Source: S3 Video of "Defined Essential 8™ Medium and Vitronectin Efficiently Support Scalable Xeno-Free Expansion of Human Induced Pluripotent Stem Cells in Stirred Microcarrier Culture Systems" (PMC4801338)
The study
The authors grow a Gibco hiPS cell line (derived from CD34+ cells of healthy donors) in Essential 8 medium on vitronectin-coated polystyrene microcarriers in 50 mL stirred spinner flasks. They then test the state of the cells and their capacity to differentiate towards cardiac and neural fates.

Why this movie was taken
It belongs to the cardiac differentiation tests. Cells still attached to microcarriers from a spinner flask were placed in low-attachment plates and treated with a commercial cardiomyocyte differentiation kit (10 days according to the caption), then re-plated on a Geltrex-coated plate and filmed. Single panel of unstained live cells in transmitted light; no fluorescent marker. The frames are labelled "Live" and carry a 25 µm scale bar. Frame interval, total duration and time since re-plating are not given. The paper does not identify the individual structures in view.

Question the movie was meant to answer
How do the cells look and behave after differentiation on microcarriers and re-plating; does anything in the field move or change shape, and if so where and in what pattern over time?

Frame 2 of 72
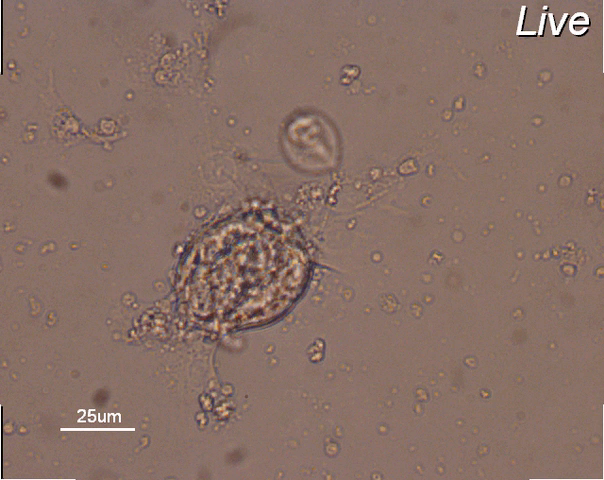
These are the progeny of human iPS cells pushed toward heart muscle while still on microcarriers, then allowed to settle on Geltrex. In cardiac kits of this kind, cells are generally steered through mesoderm to cardiac progenitors by timed changes in signalling, notably Wnt. Young cardiomyocytes that result can beat without nerves: their membranes depolarise spontaneously, calcium enters and triggers further release from internal stores, and sarcomeres shorten until calcium is pumped away. Gap junctions let a cluster beat as one. The movie asks whether anything here does so.

The main candidate is a compact, granular body about 45 µm across, probably a multilayered cell aggregate. Polystyrene carriers are usually well over 100 µm wide, so it seems too small for a whole cell-coated bead if the scale bar is right. It has anchored: thin processes and faint, flattened cell material extend from its margin onto the matrix, giving any contraction something to pull against. Beside it, a smooth body of about 20 µm, slightly out of focus, may be a rounded or swollen cell sitting higher up. Scattered granules and small vesicles suggest considerable cell death or shedding, and few spread cells remain. Without a marker, one still shows neither cardiac identity nor beating.

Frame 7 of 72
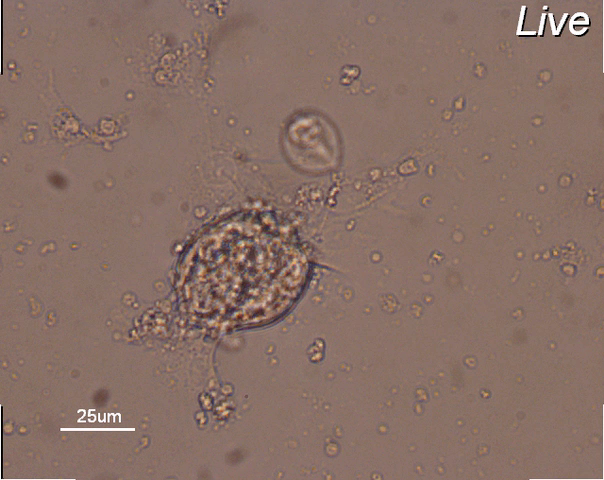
The aggregate has probably just begun a contraction. It holds still through frame 6, then by frame 7 its granular interior rearranges as a whole and the margin facing the smooth neighbour draws inward by about 0.8 µm. The flank opposite the attached process shifts outward by about half a micrometre, while the margin below that process hardly moves. Granules lying toward the smooth neighbour are pulled about 0.5 µm toward the aggregate, whereas distant debris stays in place and in focus. Stage drift or refocusing is therefore unlikely: the force arises within the aggregate and is probably passed outward through faint cell material or matrix fibres.

If these are cardiomyocytes, a calcium rise spreading through gap junctions would let myosin shorten the sarcomeres of many cells together. Because cell volume is nearly constant, cells that shorten in one direction thicken in others. That could explain why one margin draws in while another bulges, and why the interior texture, which is also sensitive to vertical movement, changes more than the outline.

A slower, non-muscle actomyosin contraction is not excluded, as the frame interval is unknown. A return to the earlier texture, then repetition, would support beating.

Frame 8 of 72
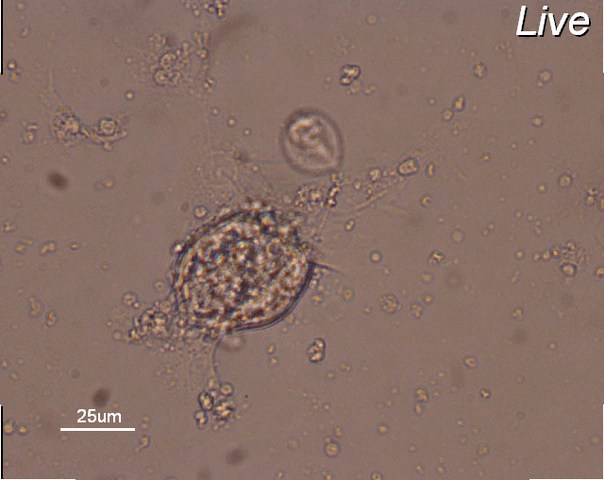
The aggregate shortens a little further in this single-frame step. The margin facing the smooth neighbour draws in by about another 0.2 µm, the flank opposite the attached process moves outward by about 0.3 µm, and the nearby granules are pulled slightly closer. The interior keeps its new granular texture, with small further shifts, while the margin below the flank process and distant debris stay in place, so this is movement of the aggregate rather than a change in image quality.

Most of the shortening was therefore over by the previous frame, and this step adds the last part seen so far. If these are cardiomyocytes, calcium is probably still high and myosin still bound to actin, so tension continues to build or is held before pumps clear the calcium. A slow, non-muscle tightening that has nearly stopped would look much the same, and without a frame interval the two cannot be separated. The contraction remains provisional until relaxation and a second cycle appear.

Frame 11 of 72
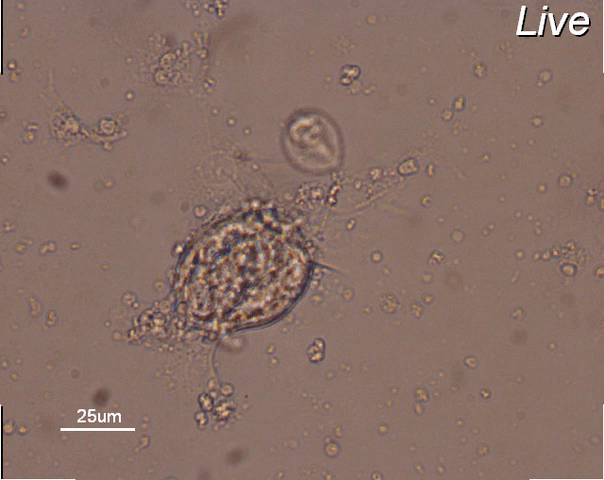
The aggregate relaxes from its first contraction. It stays shortened through frame 10, with at most a slight easing, then by frame 11 its interior switches almost completely back to the curved arrangement of patches seen before the contraction. The margin facing the smooth neighbour moves back out by about 1 µm. The nearby granules recoil by about 0.6 µm and the smooth neighbour shifts slightly away, while distant debris holds still. This recoil shows that the surrounding material is elastic and was being stretched by the aggregate.

A shortening, a brief hold and a release to the starting texture look more like a pulse than a steady, non-muscle tightening. In cardiomyocytes, relaxation begins as SERCA returns calcium to the internal stores and the sodium-calcium exchanger exports it. Troponin then blocks new myosin binding, and the stretched matrix attachments and cytoskeleton recoil. That mechanism is inferred, since calcium is not imaged here. Repeated switching between the same two textures would be stronger evidence for beating.

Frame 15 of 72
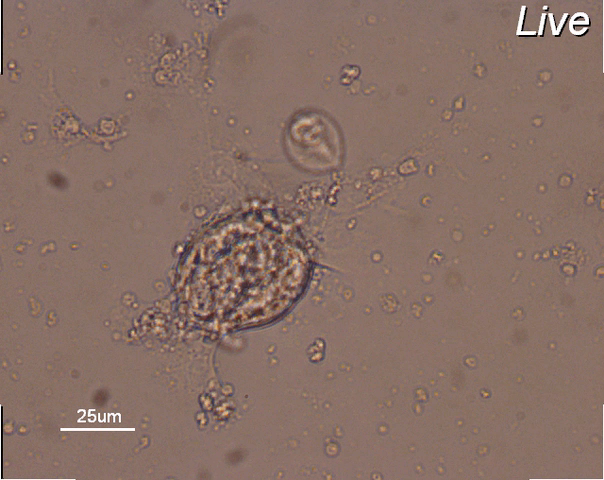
The aggregate finishes relaxing and comes to rest. After the fast release, its flank opposite the attached process eases back by about another 0.3 µm and the interior patches settle slightly until about frame 14. It is then still, with the same curved arrangement as before the first contraction. The margin facing the smooth neighbour, the flank process and the lower strand barely move, and the faint material spread on the matrix shows no pull toward the aggregate. The smooth neighbour, however, drifts sideways by about 0.4 µm, unlike the debris around it, so it is probably loosely attached.

A fast release with a small slow tail, followed by a pause, fits cells entering the relaxed phase between beats. In immature cardiomyocytes generally, cytosolic calcium is then low, while pacemaker current and sodium-calcium exchange slowly bring the membrane back toward threshold. Neither is visible here, and a single non-muscle tightening that has let go would look equally still. Another abrupt change, followed by a return to this same texture, would show that this is the resting state of a repeating cycle.

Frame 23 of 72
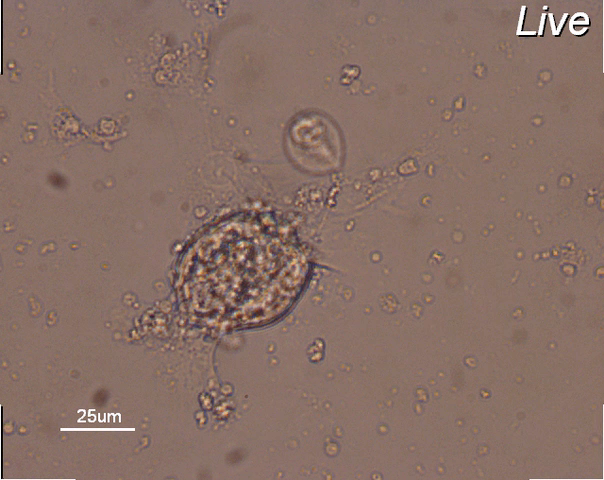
The aggregate has fired a second time, which makes rhythmic contraction by cardiomyocytes the best reading so far. Its interior keeps the same curved arrangement to frame 22, although the margin facing the smooth neighbour has already moved in by about 0.1 µm from frame 21, perhaps the very start of shortening. By frame 23 the patches across the whole body break into the coarser, granular pattern of the first contraction and that margin is drawn in by about 0.9 µm. The flank opposite the attached process bulges outward and the margin below the process hardly moves. Nearby granules are pulled about 0.6 µm toward the aggregate and the smooth neighbour by about 0.3 µm, while distant debris stays put, so the force again comes from within.

Long rest followed by an abrupt, body-wide change is what spontaneous depolarisation reaching threshold would produce: calcium enters, triggers release from internal stores, and coupled cells shorten nearly together. Onsets about 16 frames apart, with release and rest between, make a slow non-muscle tightening less likely, though two events do not establish a regular rhythm, and without the frame interval no beat rate follows. Return to the curved texture would complete the test.

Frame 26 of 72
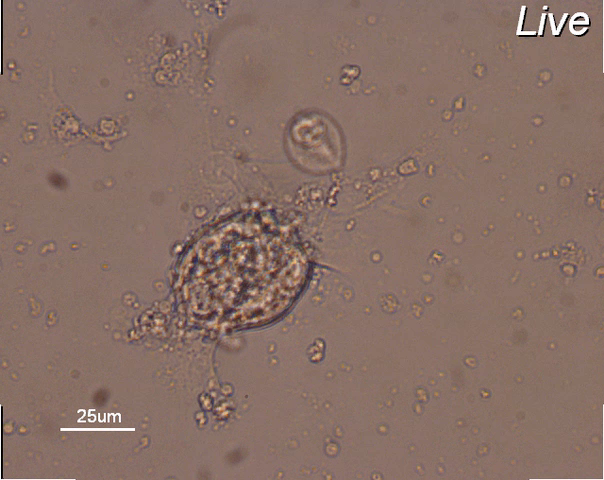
The aggregate is starting to relax from its second contraction. It keeps the contracted, granular texture through frame 25, then by frame 26 the interior has moved roughly a third of the way back toward its resting arrangement. The margin facing the smooth neighbour has eased out by about 0.3 µm but is still clearly drawn in, and the nearby granules have recoiled part of the way. The margin below the flank process and distant debris stay put, so the recoil again belongs to the aggregate and the material it pulls on.

The image has caught the cells partway through release. In cardiomyocytes generally, this is when calcium has begun to fall and some cross-bridges have let go while others still carry tension; cells releasing at slightly different moments would look similar, and neither is measured here. Abrupt shortening, brief hold and prompt release repeat the first event closely, which makes a slow non-muscle tightening unlikely. Full return of the curved bands in the next frames would complete the second cycle.

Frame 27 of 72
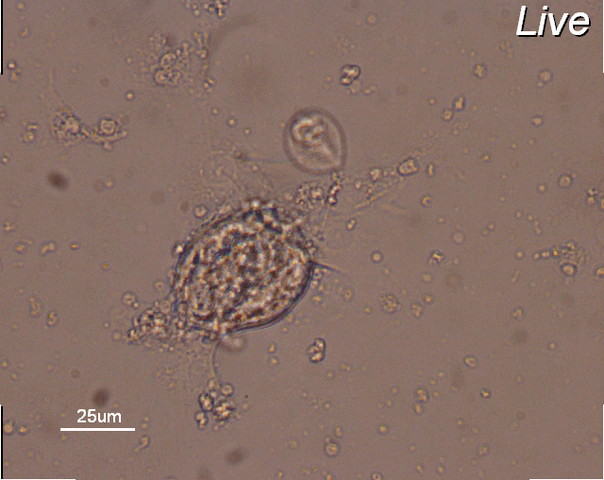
The aggregate completes most of its second relaxation in this single step. The release that had only begun one frame ago now carries through: the granular patches merge back into nested curved bands across the centre and upper part, and the margin facing the smooth neighbour moves out by about 0.7 µm to its resting place. The nearby granules recoil by about 0.4 µm and the smooth neighbour also shifts slightly away. The flank opposite the attached process is still displaced by about 0.2 µm, so a little settling remains.

This completes two full cycles that start and end in the same texture. In cardiomyocytes generally, once calcium falls far enough troponin shuts off new cross-bridges across the cell, tension drops quickly, and stretched attachments pull the tissue back into shape. The small displacement left would be a slow tail, as the last cross-bridges detach and viscoelastic cell material catches up. A still interior in the coming frames would confirm rest.

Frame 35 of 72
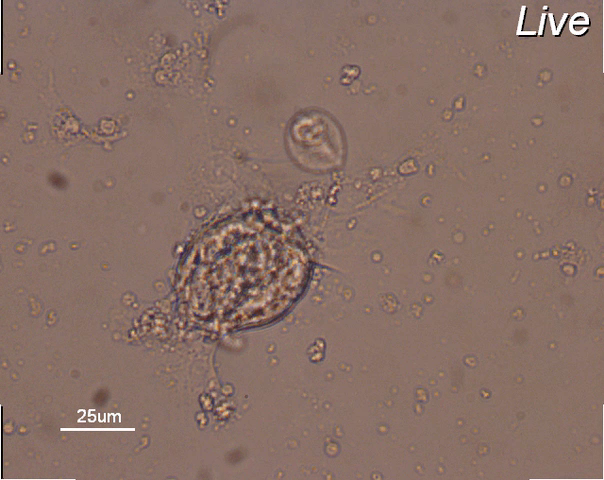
The aggregate settles and then rests between contractions. By frame 29 its flank opposite the attached process eases back by the last 0.2 µm and the interior shifts slightly, the tail of the second relaxation. From then on the interior keeps the same nested curved bands through frame 35 with no change beyond flicker. The rim, the flank process and the lower strand stay put, and the thin cell material spread on the matrix shows no pull.

The cells have therefore gone through contraction, release and rest twice, returning to a similar texture each time, which strengthens the beating interpretation. The long pause relative to the brief pulse suggests that the rate is set by the wait for the next trigger rather than by the speed of contraction. In immature cardiomyocytes generally, that wait reflects slow diastolic depolarisation, driven by pacemaker current and calcium-linked sodium-calcium exchange; neither is measured here. If the roughly 16-frame spacing holds, a third contraction should begin near frame 38 or 39. A clearly different time would mean the rhythm is irregular.

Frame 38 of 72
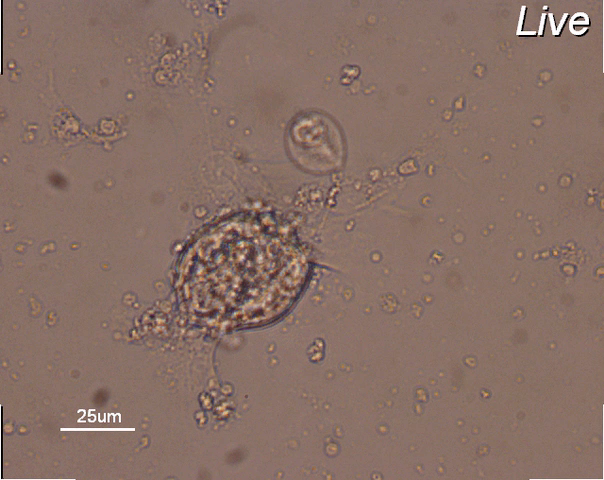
The aggregate has contracted a third time, close to when its earlier rhythm predicted. It is still at rest in frame 36, which frame 37 merely repeats, and by frame 38 its nested curved bands have broken into the coarse granular texture of the earlier contractions. The margin facing the smooth neighbour has drawn inward by about 1 µm, and the flank opposite the attached process bulges outward. Onset comes 15 frames after the second, against 16 for the first interval, so the beat is roughly regular.

This repeating rest and abrupt, body-wide shortening is what electrically coupled, spontaneously active cardiomyocytes would produce, though cardiac identity still lacks a marker.

The nearby granules shift about 0.7 µm and the smooth neighbour about 0.4 µm toward the aggregate, as in the earlier beats, while more distant debris stays put. The pull fades with distance, so the faint cell material and fibres between them probably transmit it. The smooth body shows no contraction of its own.

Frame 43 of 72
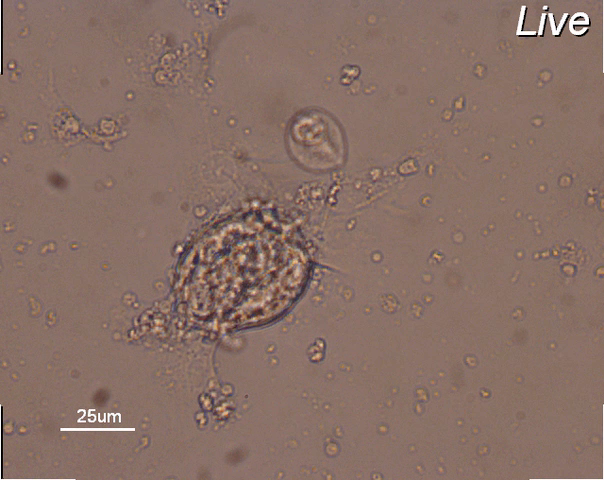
The aggregate has held its third contraction and is now relaxing. Its coarse granular texture persists through frame 42, with slight easing from about frame 41. By frame 43 the interior has reorganised into curved bands and the margin facing the smooth neighbour has moved back out by about 1 µm. The nearby granules and the smooth neighbour recoil by about 0.6 µm in the same step. Matrix fibres or thin cell material probably carry the pull and then slacken.

Shortening spans about five frames here, but some of these repeat the image before, and only three different images show the aggregate contracted, as in the first two beats. Contraction therefore lasts about equally long each time, as far as this movie can resolve. A steady duration is what cardiomyocytes with a consistent action potential and calcium clearance would give, although neither is measured. The slight easing followed by abrupt release fits calcium starting to fall before most cross-bridges let go together across coupled cells; whether relaxation is complete needs the next frames.

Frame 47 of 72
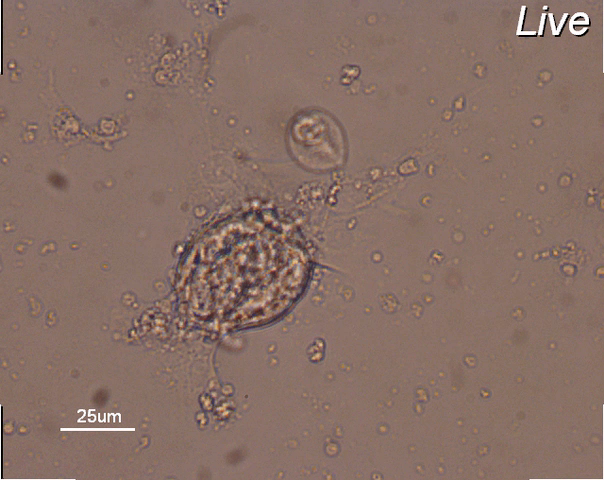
The aggregate has entered its third rest, so the release at frame 43 was most of the relaxation. A residual settling follows over the next frames: the flank opposite the attached process eases back by about 0.3 µm and the interior patches shift slightly, mostly by frame 44 and ending by about frame 46. The curved bands then hold through frame 47. The margin facing the smooth neighbour and the lower strand change very little, and the nearby granules show no further shift, as expected once the aggregate stops pulling on them.

Calcium in the cells has probably returned to a low level while their membranes drift slowly back toward threshold. The same fast release and short tail were seen after both earlier beats, so tension seems to be lost in a similar way each time, with no sign of a contracture from calcium overload. If the 15- to 16-frame spacing persists, the fourth contraction should begin around frames 53 to 54.

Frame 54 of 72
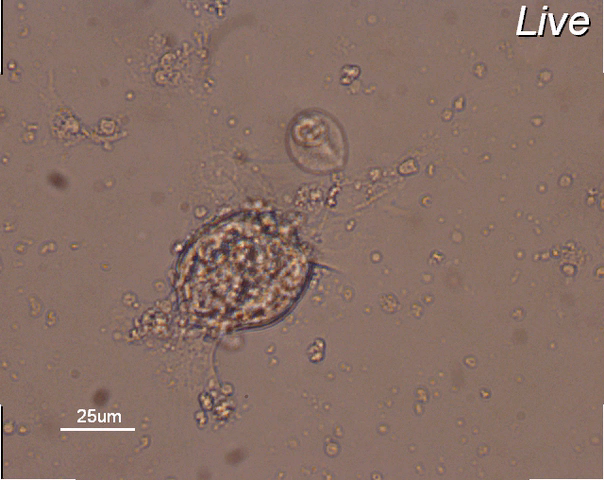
The aggregate has fired a fourth time, within the predicted window. It stays at rest through frame 53, then by frame 54 its curved bands break into the coarse granular texture of earlier contractions. The margin facing the smooth neighbour draws inward by about 1 µm and the flank opposite the attached process bulges outward, while the margin below that process hardly moves. This repeated asymmetry suggests firmer anchorage there, or contractile cells aligned mainly between the two ends that draw in.

The nearby granules shift about 0.6 µm and the smooth neighbour about 0.35 µm toward the aggregate while distant debris stays put, strengthening the passive-tug reading.

Onset comes 16 frames after the third, so the three intervals so far are 16, 15 and 16 frames, a spread no larger than the frame sampling can produce. The rhythm is thus regular to within the resolution of this movie, as expected from a pacemaker mechanism that repeats the same slow drift to threshold after each beat; voltage is not measured.

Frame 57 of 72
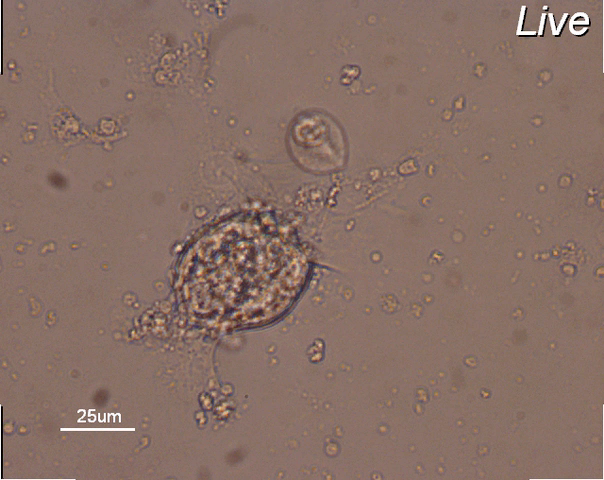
The aggregate is holding its fourth contraction and may just be starting to ease. By frame 56 the margin facing the smooth neighbour draws in by about another 0.1 µm and the flank opposite the attached process moves slightly further outward, the end of shortening. By frame 57 the patches in its centre and lower left rearrange a little and the interior moves slightly toward its resting texture. The nested bands of rest have not returned, the margin stays drawn in, and the nearby granules and smooth neighbour show no convincing recoil, so tension on the connecting material has not slackened.

The cells may be early in relaxation, with calcium starting to fall but enough myosin still bound to actin to maintain shortening; a similar slight easing came before the abrupt release in earlier beats. Uneven relaxation, with some cells releasing before others, could also explain the local change. Full return of the bands, with the neighbour springing back, would confirm release.

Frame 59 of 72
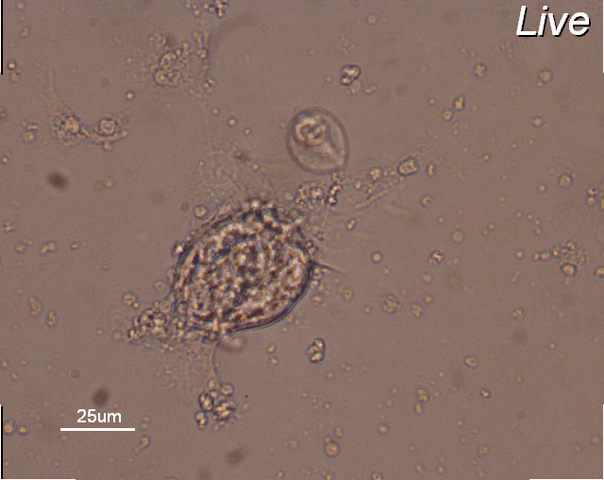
The aggregate has now released its fourth contraction. By frame 59 its coarse granules have regrouped into nested curved bands through the centre and upper part, and the margin facing the smooth neighbour has moved back out by about 0.9 µm. The nearby granules recoil by about 0.6 µm and the smooth neighbour by about 0.4 µm, while the margin below the flank process and more distant debris hold. Together these meet the test set at frame 57, so the small change seen then was at most the start of relaxation.

The aggregate was contracted in three different images, as in the earlier beats once repeated frames are set aside, so the duration of shortening looks constant within the resolution of this movie. Falling calcium probably let cross-bridges detach across the coupled cells, while stretched attachments helped restore the aggregate's shape and the connecting material slackened. Calcium and tension are not measured, and any late settling remains to be seen. If onsets stay 15 to 16 frames apart, a fifth contraction should begin around frames 69 to 70.

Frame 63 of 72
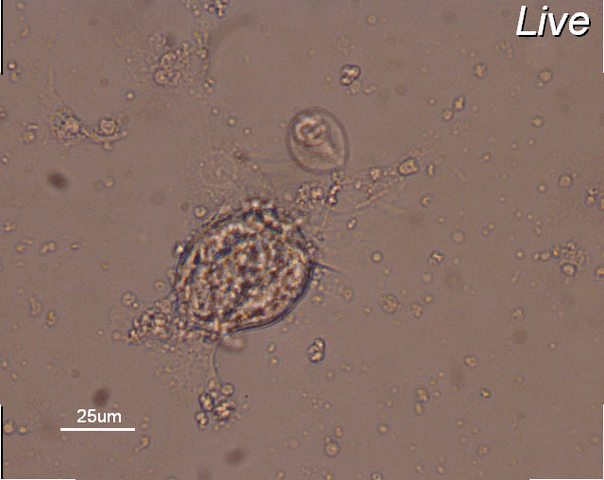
The aggregate has settled into its fourth rest. By frame 60 its flank opposite the attached process eases back by about 0.3 µm and the curved bands sharpen slightly in the centre and lower left, with traces of settling to about frame 62; the bands then hold through frame 63. The margin facing the smooth neighbour stays out. The release seen by frame 59 was therefore most of the relaxation, followed by the same short tail as after earlier beats.

All four contractions have now ended in a similar resting texture, with no sign that shortening accumulates from beat to beat. If these are cardiomyocytes, calcium is probably being cleared well enough between beats for the sarcomeres to relax and the attachments to restore the same shape. The membranes would meanwhile be drifting back toward threshold, though neither calcium nor voltage is measured. This pause is still too short to test the predicted fifth onset around frames 69 to 70.

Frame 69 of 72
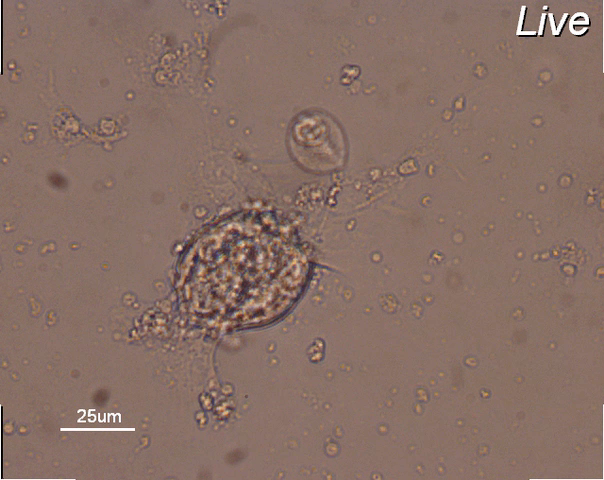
The aggregate has fired a fifth time, within the predicted window. It stays at rest through frame 68, then by frame 69 its curved bands break into coarse granules and the margin facing the smooth neighbour draws inward by about 0.7 µm. The margin below the flank process holds, the nearby granules are pulled about 0.5 µm toward the aggregate and the smooth neighbour about 0.3 µm, again fitting a passive tug.

Onset comes 15 frames after the fourth, so the four intervals are 16, 15, 16 and 15 frames, a spread that frame sampling alone can explain. The trigger therefore restarts with a nearly constant delay after each beat. Five onsets make spontaneous, regular beating by cardiomyocytes the clear best reading, despite the lack of a marker.

Most of the shortening appears across the aggregate by the first changed image, as expected if gap junctions spread the depolarisation faster than this movie can resolve; any pacemaker site stays hidden. The movement is a little smaller than at the onset of the previous three beats, so this image may have caught the cells before full shortening.

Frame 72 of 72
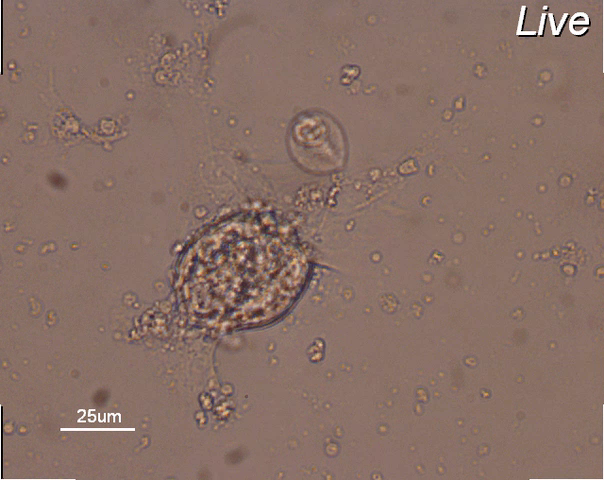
The aggregate completes its fifth shortening and is still holding it when the movie ends. By frame 70 its margin facing the smooth neighbour draws in by about another 0.3 µm, the flank opposite the attached process moves slightly further outward and the interior patches rearrange a little more. The nearby granules are pulled a further 0.2 µm by frame 71, and the smooth neighbour by about 0.1 µm, so the pull was still building at onset. By frame 72 the interior has moved very slightly back toward its resting texture, but the coarse granules, the drawn-in margin and the tug on the neighbours remain.

The first beat also needed a second step to reach full shortening, so contraction of the whole aggregate takes long enough to be caught partway. The slight easing at the end resembles the one that came before earlier releases, when calcium would be starting to fall with most cross-bridges still engaged. Relaxation of this beat is not recorded.

Overall, the movie shows four complete contraction-relaxation cycles and a fifth onset, concentrated in one anchored aggregate that pulls its close surroundings passively. Spontaneously beating, coupled cardiomyocytes best explain this; their identity, calcium handling and actual rate remain unmeasured.

